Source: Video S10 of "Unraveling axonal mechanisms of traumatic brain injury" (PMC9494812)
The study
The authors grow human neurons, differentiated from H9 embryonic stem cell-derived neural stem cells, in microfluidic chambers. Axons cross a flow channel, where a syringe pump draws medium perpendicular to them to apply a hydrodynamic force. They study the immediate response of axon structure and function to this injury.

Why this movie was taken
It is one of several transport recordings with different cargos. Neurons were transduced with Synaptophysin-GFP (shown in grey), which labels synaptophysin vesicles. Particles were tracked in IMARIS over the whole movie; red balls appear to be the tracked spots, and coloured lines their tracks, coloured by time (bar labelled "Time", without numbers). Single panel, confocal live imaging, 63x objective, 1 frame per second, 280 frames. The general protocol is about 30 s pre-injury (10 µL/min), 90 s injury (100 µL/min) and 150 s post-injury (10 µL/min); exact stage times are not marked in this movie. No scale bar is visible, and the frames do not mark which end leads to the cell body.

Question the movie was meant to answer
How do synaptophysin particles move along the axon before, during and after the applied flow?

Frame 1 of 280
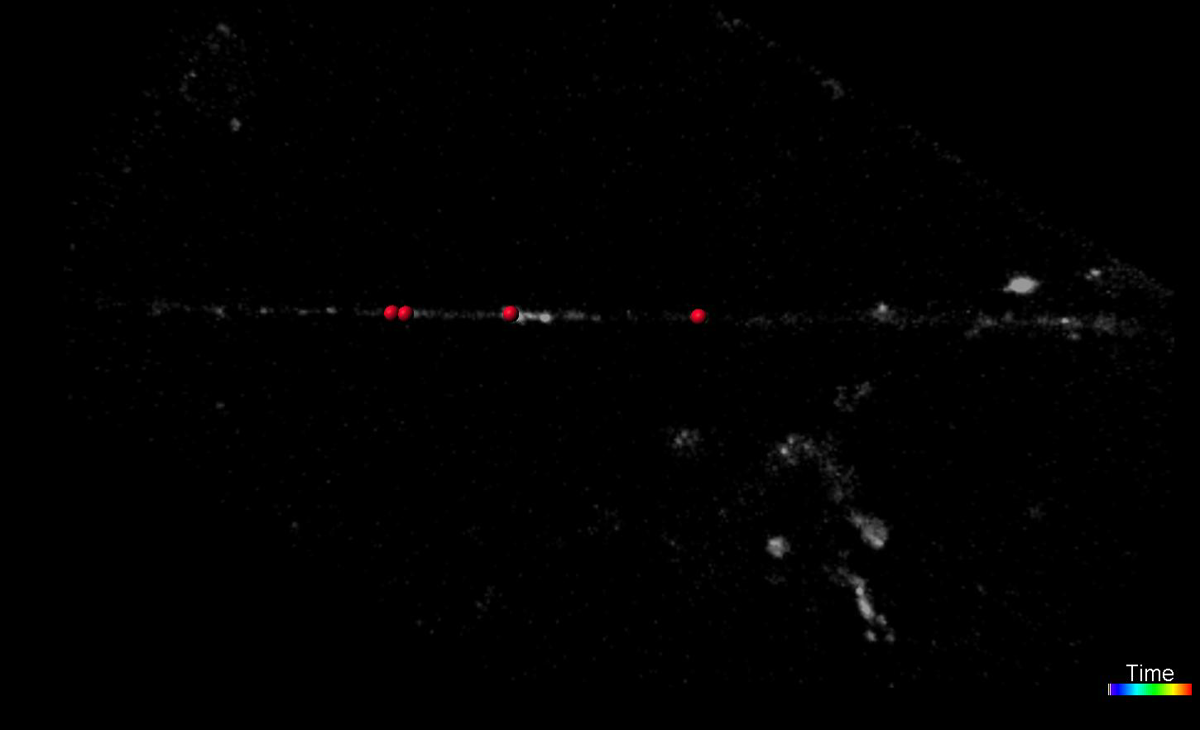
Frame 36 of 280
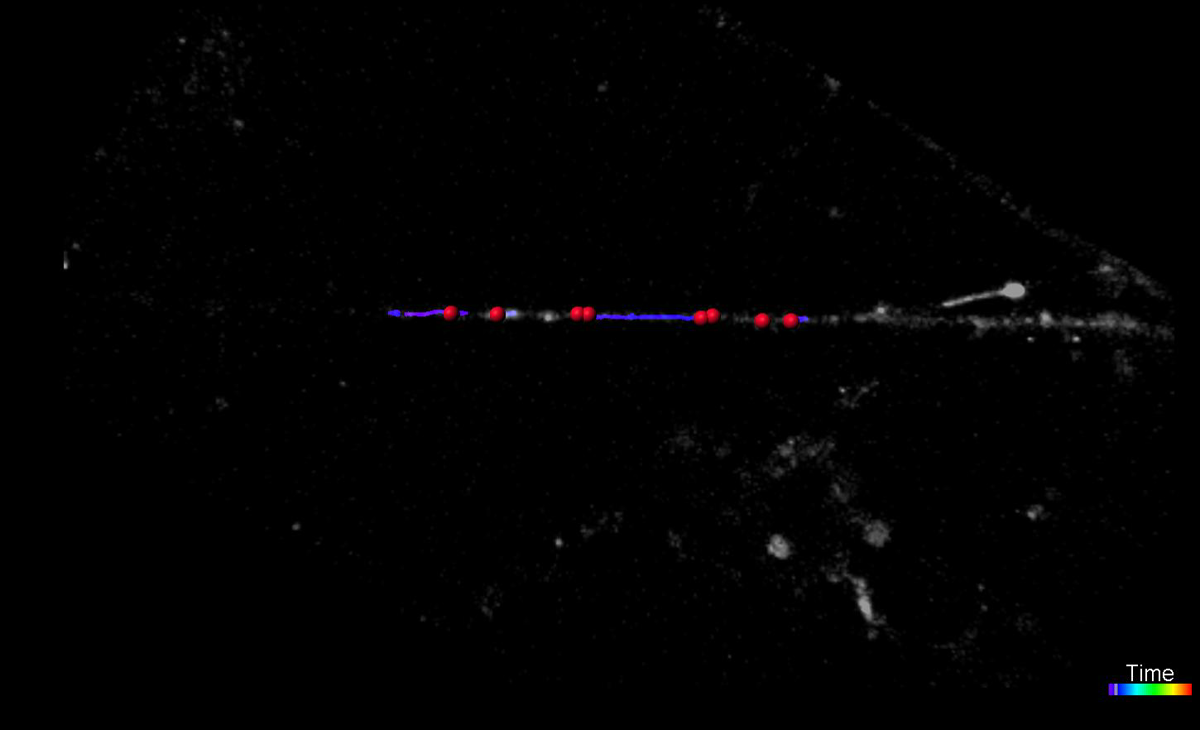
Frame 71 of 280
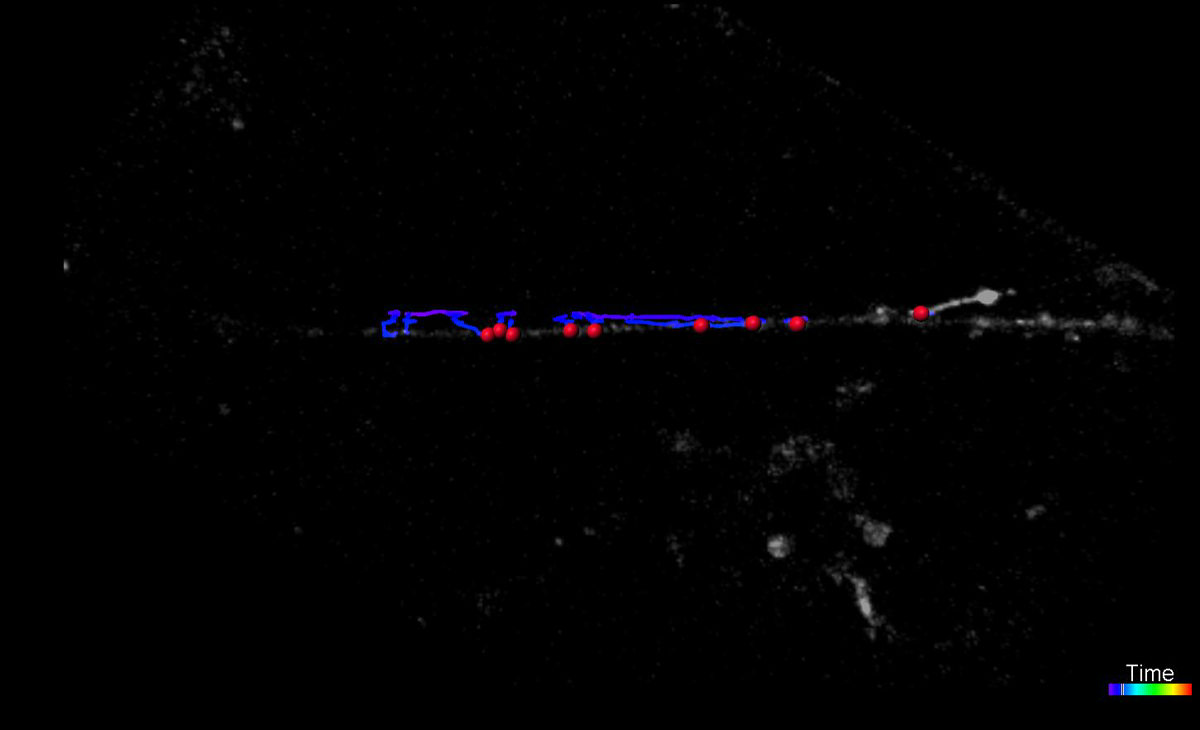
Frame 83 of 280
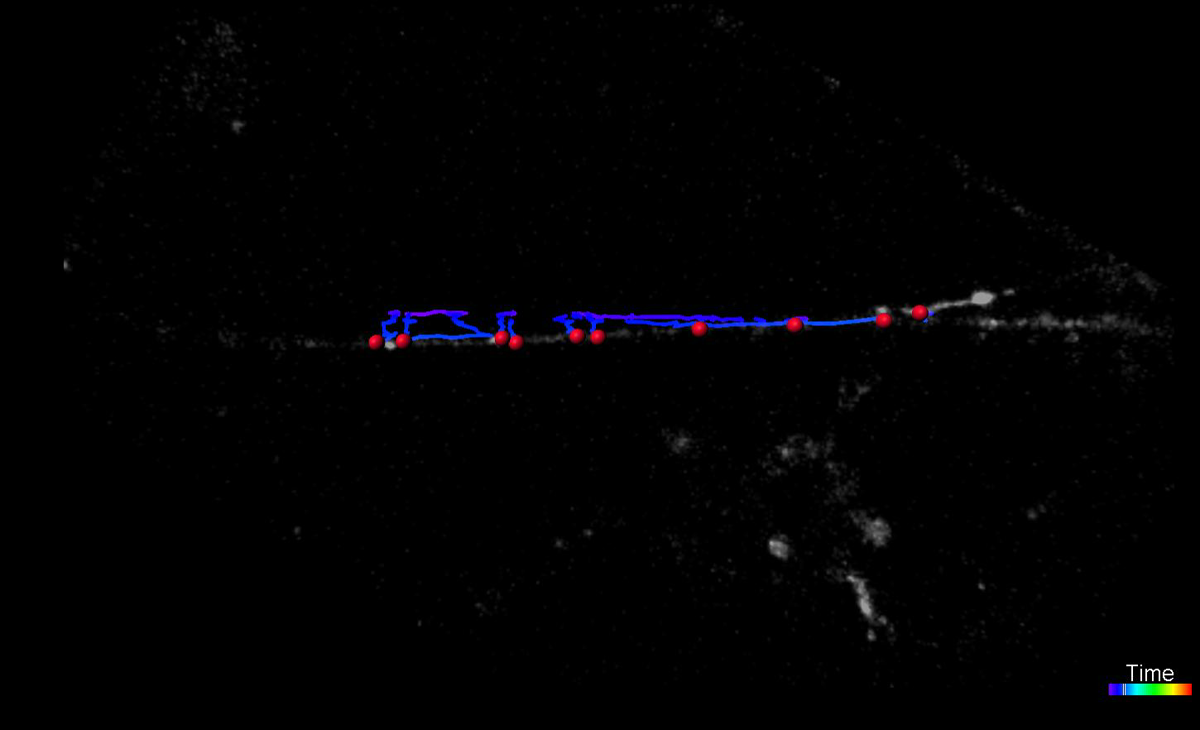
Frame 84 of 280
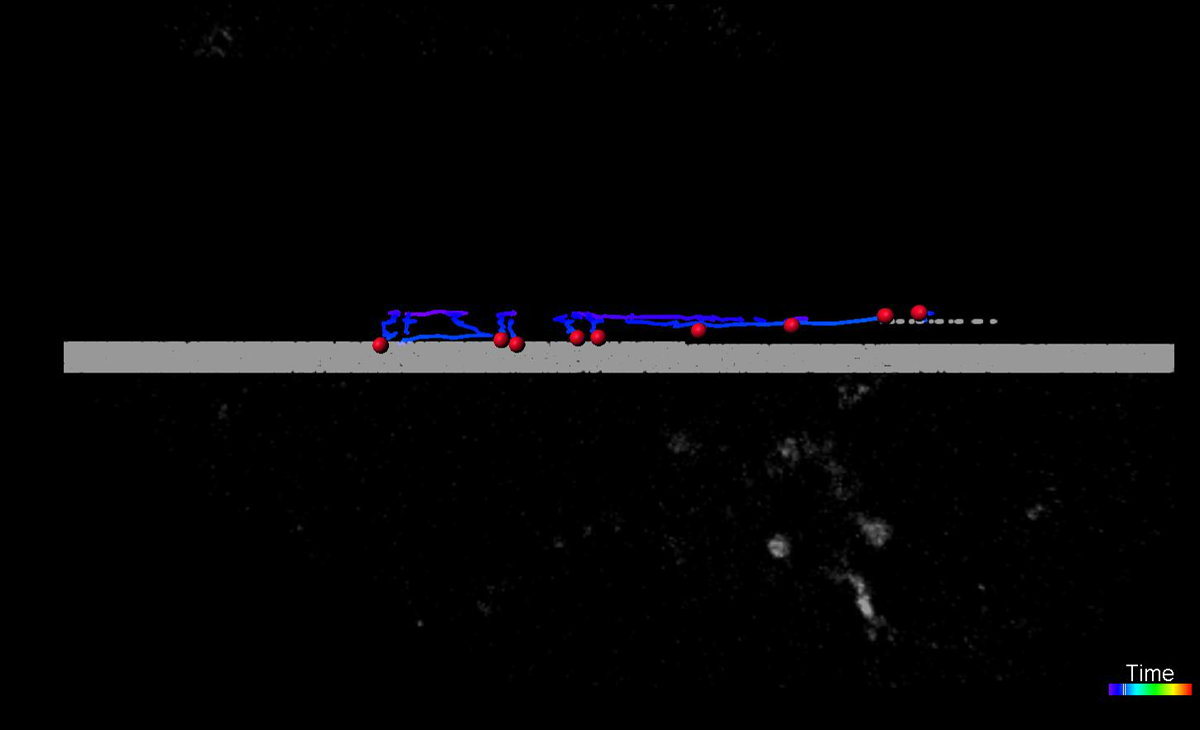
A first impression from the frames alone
The brightest cluster on the shaft fades or disperses around load onset. Seen: a compact bright punctum beside the cluster-edge particle keeps its place and brightness through about 36 s. It is weaker at 40, gone from that position by 48, and the whole cluster is inconspicuous by 72, though nearby shaft is still visible. The sag begins at about 37 s. Inference: a parked vesicle pool or forming presynaptic site may be released or dispersed by load, perhaps supplying some of the later runners. The notes describe the edge particle's hop but not the loss of the cluster itself.

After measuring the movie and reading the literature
Tracking balls hide a bright vesicle cluster
A bright spot of synaptic-vesicle label that seems to vanish as flow begins is first briefly out of focus and then covered by red tracking balls; it returns to its earlier brightness after the focus dip, so the movie does not show vesicles dispersing at load onset.

What could not be tested comes first. Signal beneath an opaque tracking ball cannot be measured, no unloaded or second synaptophysin movie is supplied, and at full load (frames 85-175) the cluster is never seen bright: 0 of 87 usable frames, including the frames in which a ball is missing. The conclusion below therefore covers frames 1-83, the span of the lead.

The lead proposes that a parked pool of synaptic vesicles disperses as flow begins to bend the axon. The visible white signal does decline in the order described, but loss at load onset is not what the pixels show.

What was read as one cluster is two bodies: an elongated cluster at x about 505, partly under a ball from the start, and a compact punctum 40 px to its right. Both dim in frames 37-39. The shaft and large debris dim too, while four of four objects lying in another plane brighten two- to sevenfold. That is a focus shift, perhaps from the pump change (inference). By frame 41 the punctum is back at 158, against 158-163 before, and the cluster edge is bright in 12 of 12 frames of 41-52, median 156 against 155.5 before load.

The later losses coincide with the display. At frame 42 a new ball is born 3 px from the punctum and moves some 20 px right. The punctum is not seen bright again, so its survival under that ball is inferred; the three frames without the ball are dim, at least partly through defocus. At 53-58 a second ball settles on the cluster. In eight later frames up to 83 one ball is absent: the cluster is at its earlier brightness in five and dim in three, which fall in frames with dimmer debris. It is bright again in 9 of 15 frames of 176-190, 13 of 40 of 191-230 and 35 of 49 of 231-279. Balls cover bright mitochondria similarly in the Mito movie.

Fig. 7E shows what appears to be this axon without overlay: a bright cluster before injury, a close pair of puncta during it, a bright cluster afterwards. The injury-stage puncta look weaker, so partial, reversible dimming at full load stays open.

Two small changes may be real. Signal joining the two bodies falls before the sag, so bending is not its cause, though overlay confounds the measure. The punctum probably hops about 2 um; bouts of about 1 um are known from unloaded axons (PMC7578807). One event cannot show a mechanical cause.

The text and five searches contain no report of such dispersal. Verdict: focus and display artefact; dispersal at onset not supported.

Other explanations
1) Load-triggered dispersal at onset (first reader), about 3%: needs loss near 37-48; C is bright in 12/12 frames of 41-52 and P recovers fully at 41. For P alone, dispersal after 41 is not directly excluded because its ball hides it and it is never uncovered in focus. 2) P makes a short hop of about 20 px (about 2 um by the Fig. 7E bar) and parks: likely (about 60%), compatible with the main explanation; n=1 event, followed by the ball rather than by visible fluorescence; cause untested. 3) Part of the initial cluster leaves in ordinary traffic before load (about 40%): 522-537 falls between 17-24 and 25-30, but the neighbouring shaft measure also fell (121 to 21) with track overlay and masking. 4) Photobleaching: against it, late peaks reach 160. 5) Real partial dimming or loosening at full load, 85-175 (about 10%): supported by 0/87 uncovered bright frames and weaker INJ puncta in Fig. 7E; against, return by 176-190 on refocus and covering balls. It lies outside the lead's frames.

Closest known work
PMC9494812 (source, opened): Fig. 7E shows a bright cluster before and after injury and puncta during it; same experiment, opposite to dispersal. PMC7578807 (opened, passages): vesicles freed from synaptic clusters make about 1 um active bouts in cultured hippocampal axons; resembles P's possible hop, but different labels and no applied force. PMC4461725 (not opened; listing only): review of mechanical forces on synaptic molecules. No searched abstract described load-triggered dispersal of a synaptophysin cluster (5 searches). What is left as new: nothing established; only one possible short hop at load onset.

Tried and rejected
The earlier statement that the cluster reappears whenever a ball moves aside was withdrawn: it holds in 5 of 8 one-ball frames of 53-83, and in none of the full-load frames with a missing ball. The predicted-position test of a check mis-assigned frames 75-78 (it used a passing particle's ball at x=467), so those four frames were read from checks. The peak of 134 at frame 131 is a drifting object off the axon. A first kymograph used a band below the axon but revealed the out-of-plane objects. Two scripts failed, replaced by a check. One crop of the mitochondrial movie missed the axon (repeated in 33).

